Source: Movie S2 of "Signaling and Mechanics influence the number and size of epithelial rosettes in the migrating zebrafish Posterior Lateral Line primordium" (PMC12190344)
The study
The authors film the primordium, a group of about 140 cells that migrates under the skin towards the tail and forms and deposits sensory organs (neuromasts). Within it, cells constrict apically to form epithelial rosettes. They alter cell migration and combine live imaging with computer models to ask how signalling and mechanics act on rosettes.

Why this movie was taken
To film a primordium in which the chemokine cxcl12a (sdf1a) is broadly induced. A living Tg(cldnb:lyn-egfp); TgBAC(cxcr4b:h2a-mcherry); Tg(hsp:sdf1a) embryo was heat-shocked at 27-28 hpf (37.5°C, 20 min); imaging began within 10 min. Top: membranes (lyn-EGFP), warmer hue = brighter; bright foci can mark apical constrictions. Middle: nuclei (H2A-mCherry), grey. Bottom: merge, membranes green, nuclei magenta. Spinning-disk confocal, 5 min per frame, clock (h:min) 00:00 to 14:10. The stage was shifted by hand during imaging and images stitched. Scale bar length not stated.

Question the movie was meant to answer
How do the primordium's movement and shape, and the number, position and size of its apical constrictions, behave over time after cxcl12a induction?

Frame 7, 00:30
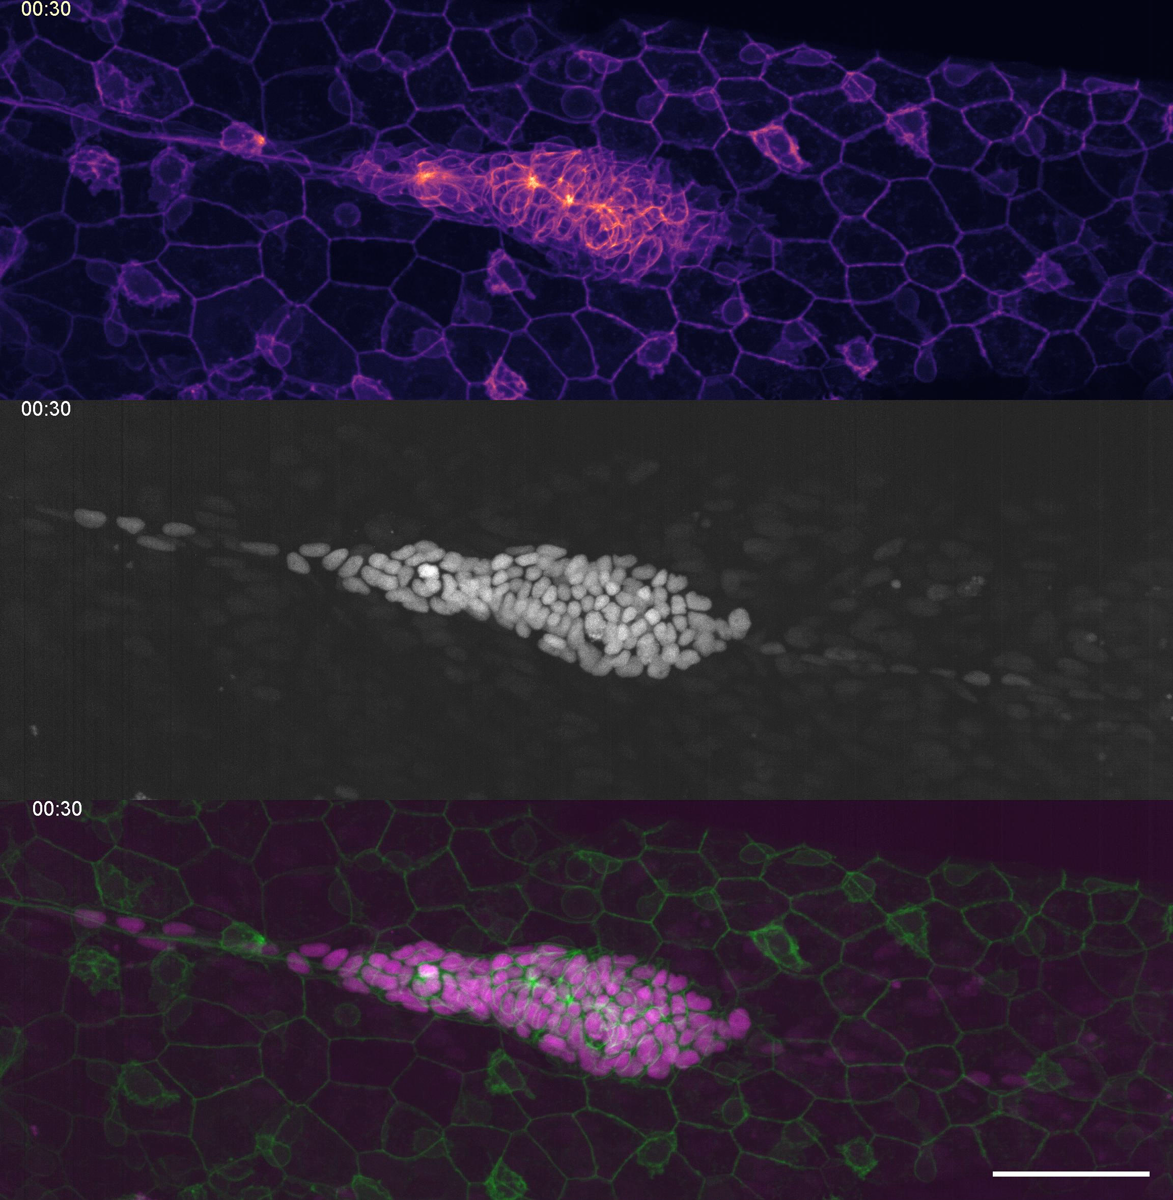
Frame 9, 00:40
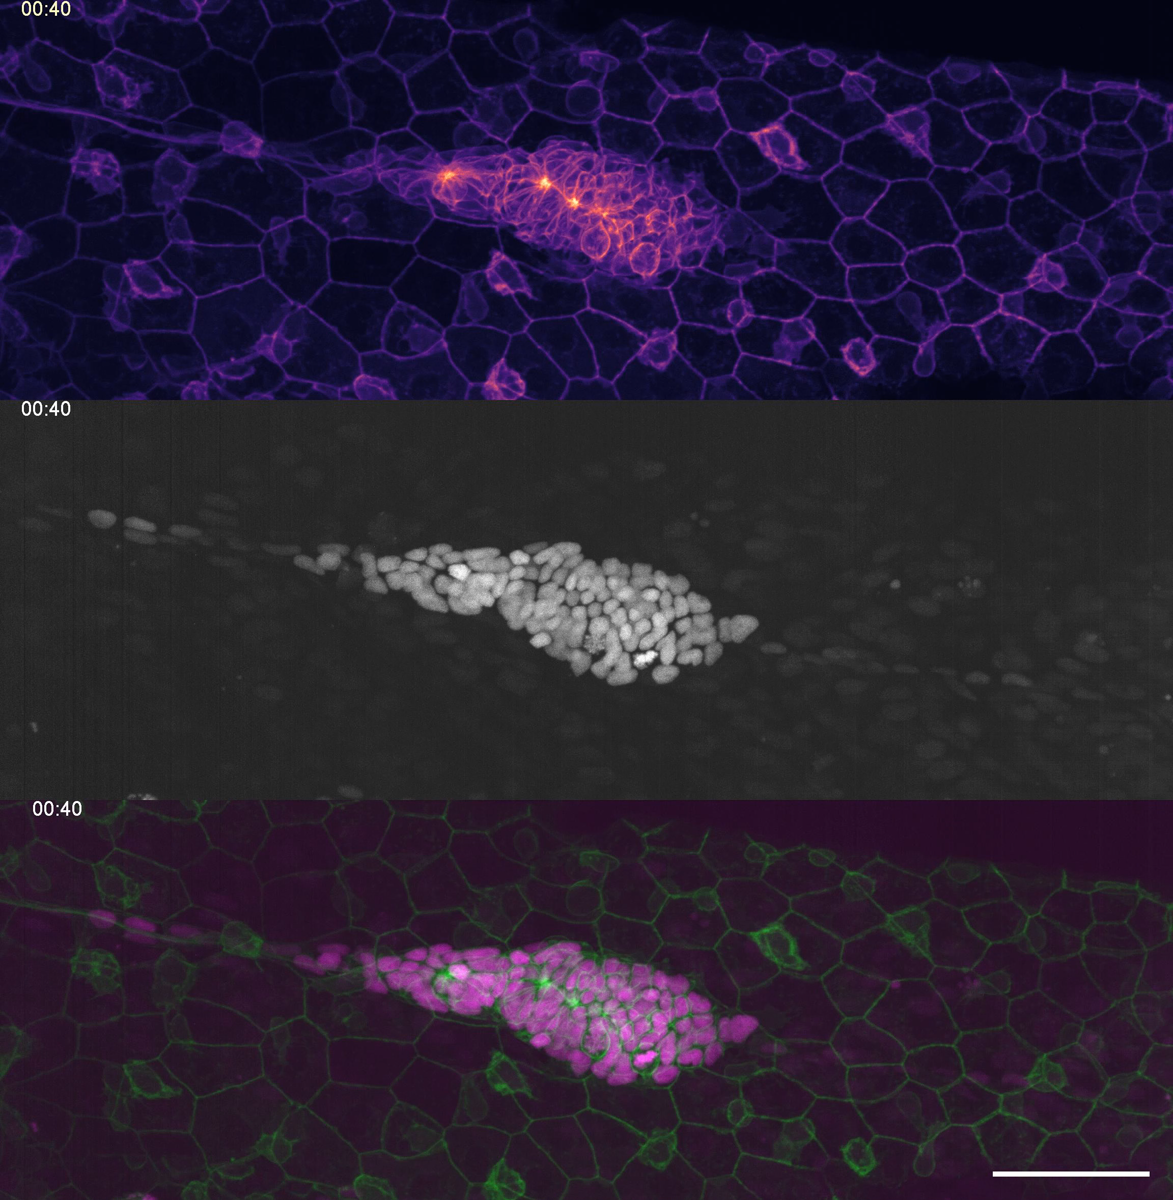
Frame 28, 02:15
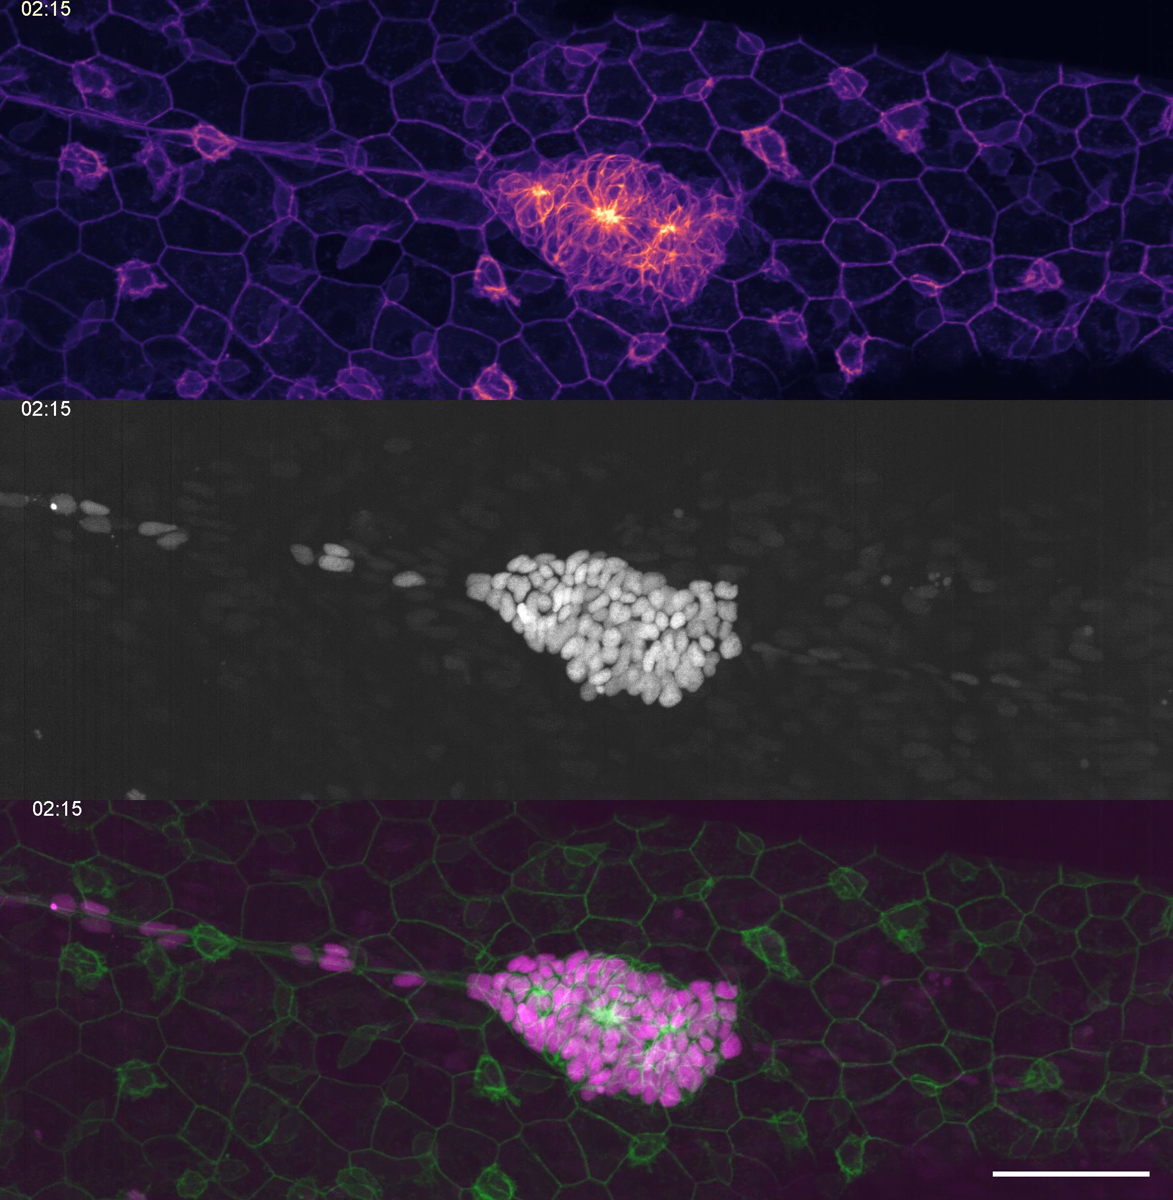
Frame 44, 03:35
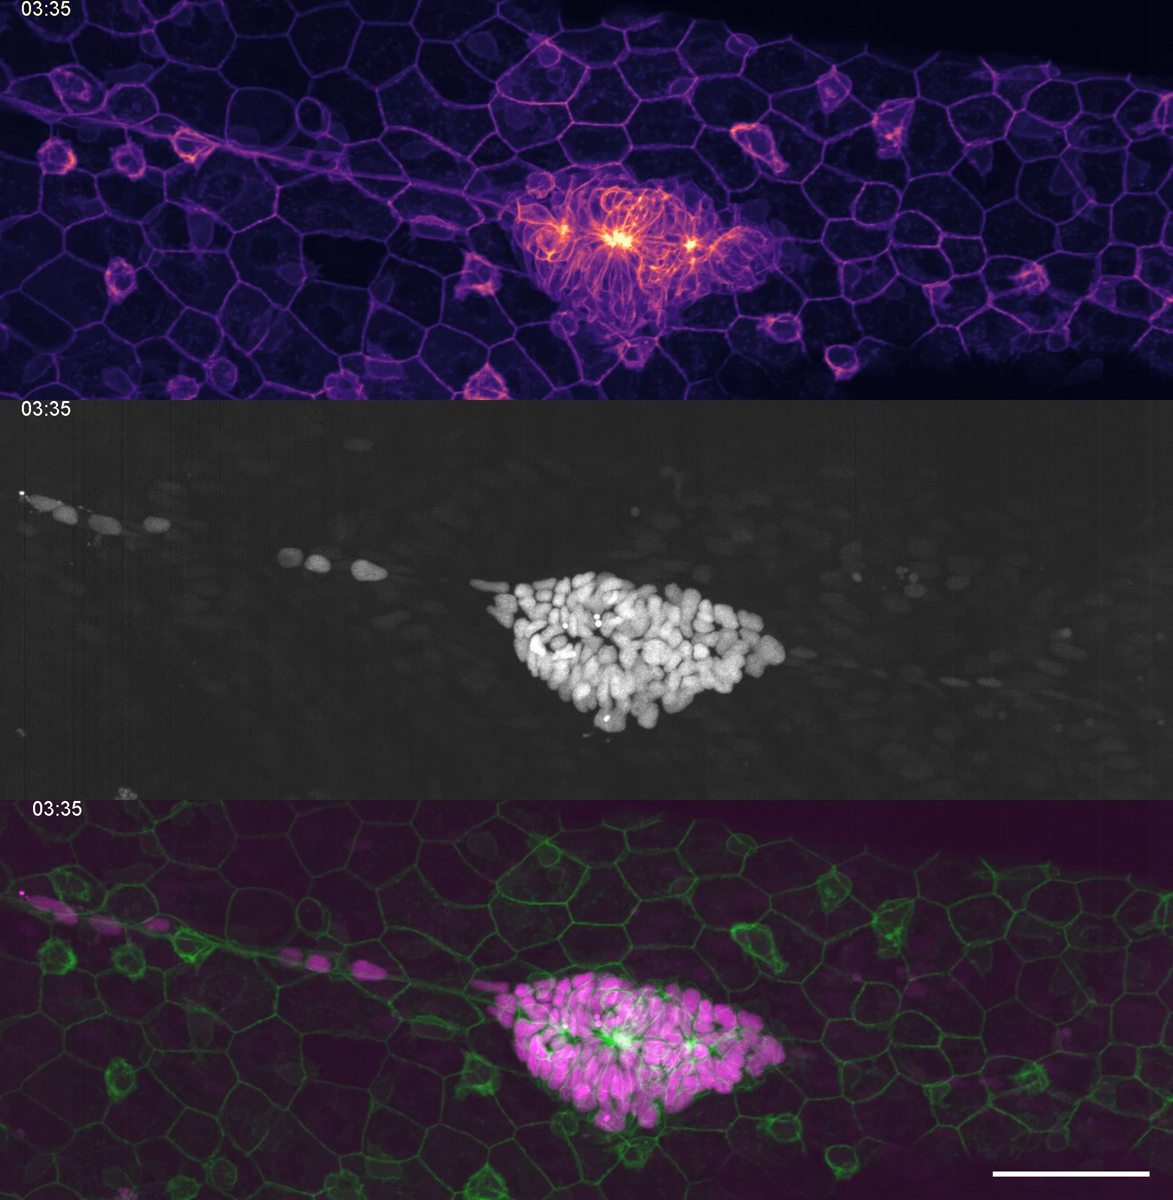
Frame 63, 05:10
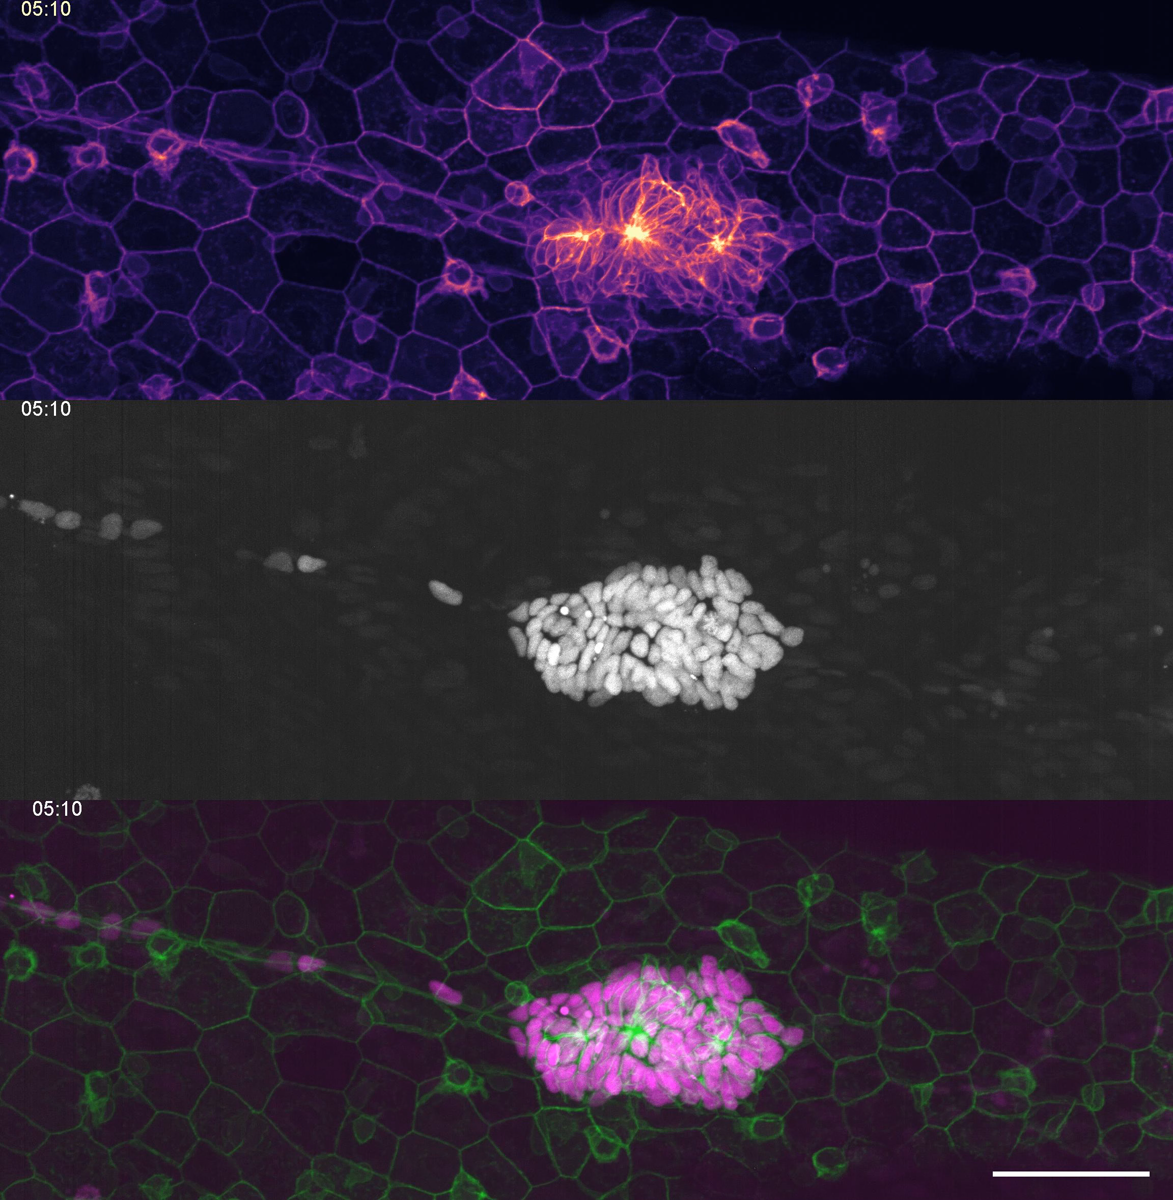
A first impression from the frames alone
Apical area of the middle rosette follows tissue shape reversibly: large when compacted, smaller when stretched, large again when released. Seen: the middle lyn-EGFP focus absorbs or joins an adjacent focus by about 00:55, enlarges as the rear closes on the stalled front, stays dominant through the stall, narrows along the migration axis during the 09:20-11:30 stretch, and broadens again once the group stands free. The later recovery happens without any visible merger, so merging alone cannot explain the size changes. Inference: leader traction probably limits how many cells, or how much apical membrane, can gather in one centre, so rosette size may be set mechanically as well as by Fgf. The display saturates, and a thicker, compacted tissue adds overlapping membrane.

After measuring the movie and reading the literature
Fused rosette's bright centre shrinks, then regrows
In one zebrafish embryo, the bright centre left after two cell rosettes fuse gets smaller while the cell group stretches and larger again once it is left behind, but most of the regrowth may come from two brightening central cells rather than from release of the stretch.

What cannot be settled comes first. The claim needs apical area in 3D, a count of cells per apex, and a heat-shock-only embryo. None is available, nuclear counting failed, and the sample is one rosette in one embryo.

Seen: after cxcl12a induction the leaders stall, the rear closes up, and two foci about 36 pixels apart at 00:40 fuse by about 01:25. The authors report this; the published paper counts it in 10 of 10 primordia. The fused centre stays large through the stall. As migration resumes and the group stretches, its bright core at a fixed grey level falls from about 300 to about 100 square pixels, and after isolation climbs to about 465. No second focus was seen joining. Skin brightness is steady during the fall, so this is not simple dimming.

Most further tests count against apical area following tissue shape. Restricting the measurement to the apex, and so leaving out most of two bright teardrop-shaped cells beside it, reduces the swing to 269, 156, 228: real, but smaller, and ending below the stall value. The trailing rosette of the same embryo is the best internal control. Its tissue narrows from 106 to about 65 pixels, yet its core dips only slightly (102 to 84) and then grows to 153 with no widening. So late growth does not need mechanical release; maturation may be enough. Within the stall, core size and height are uncorrelated or negatively correlated; within the stretch they are uncorrelated; only the final phase correlates strongly. Signal in excess of the surrounding tissue is flat after fusion, and a core defined relative to that tissue is larger when stretched, as expected if a compacted tissue thins and fewer membranes overlap in projection. By some cuts the fall begins before most of the stretch.

The other movies do not repeat it: 0 of 1 independent fused rosettes. In the morphant the fused focus grows, then splits on re-lengthening, as Supp Fig. S1 plots, and its deposited rosette dims while rounding up. Movie S4 is the same embryo. The authors' simulation of this experiment (Fig. 5D) also ends in splitting.

My reading, inferred: fusion made the centre large, thinning and some pulling made it look smaller, and two brightening sensory-like cells plus rounding made it large again. Their identity is untested; the preprint shows multiple atoh1a cells at fused constrictions, but the published version dropped those data. What remains new is one rosette that shrank and regrew without being seen to split. Whether traction limits how many cells gather is untested.

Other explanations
R1 (about 15%): tissue stretch itself reversibly sets apical area or cells per apex. For: timing; apex-only 269 to 156 to 228. Against: the trailing rosette narrows with only a slight dip and grows without widening; no positive within-phase correlation before release, and a negative one in frames 49-112; flat excess; S6 fused rosette splits, and its deposited one dims while rounding.
R2 (about 10%): purely a display effect (clipping, projection, thickness). For: the ring-relative core reverses the trend. Against: skin is steady; the change is visible by eye.
R3 (about 5%): a heat-shock recovery clock. Against: the two rosettes of this embryo differ. Not excludable without a heat-shock-only movie.

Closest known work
Nearest: PMC13405218, the published Development version, opened in part. Same: fusion to a larger rosette in 10/10 heat-shocked primordia, length change around fusion and split, split then re-fusion in 5/16 PP1 + cxcl12a primordia, tension opposing clustering. Left as new: one fused rosette whose bright centre shrinks and regrows with no split or second fusion seen (n = 1, cause untested).
PMC12190344, opened: the preprint, same argument.
PMC5235355, opened at keywords: Notch gives fewer, larger proneuromasts; signalling, not stretch.
PMC10820872, abstract only: rosette integrity under Mcf2lb; genetic, not stretch.

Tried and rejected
- Luma-threshold components merged with neighbouring bright cells; replaced by opened, filled cores, then by apex-only and sector measures.
- A check printed and correlated shifted columns ('h' was aspect ratio, 'AR' was area); height correlations redone in a check.
- My first report said the trailing rosette shows no dip; with the same 210 measure it has a small one (102 to 84).
- Nuclear counts for cells per rosette were implausible; discarded.
- S5 tracking failed when the rosette left the field.
- Global dimming rejected, apart from frame 8.
- Colour-map inversion is approximate; grey levels are nominal.

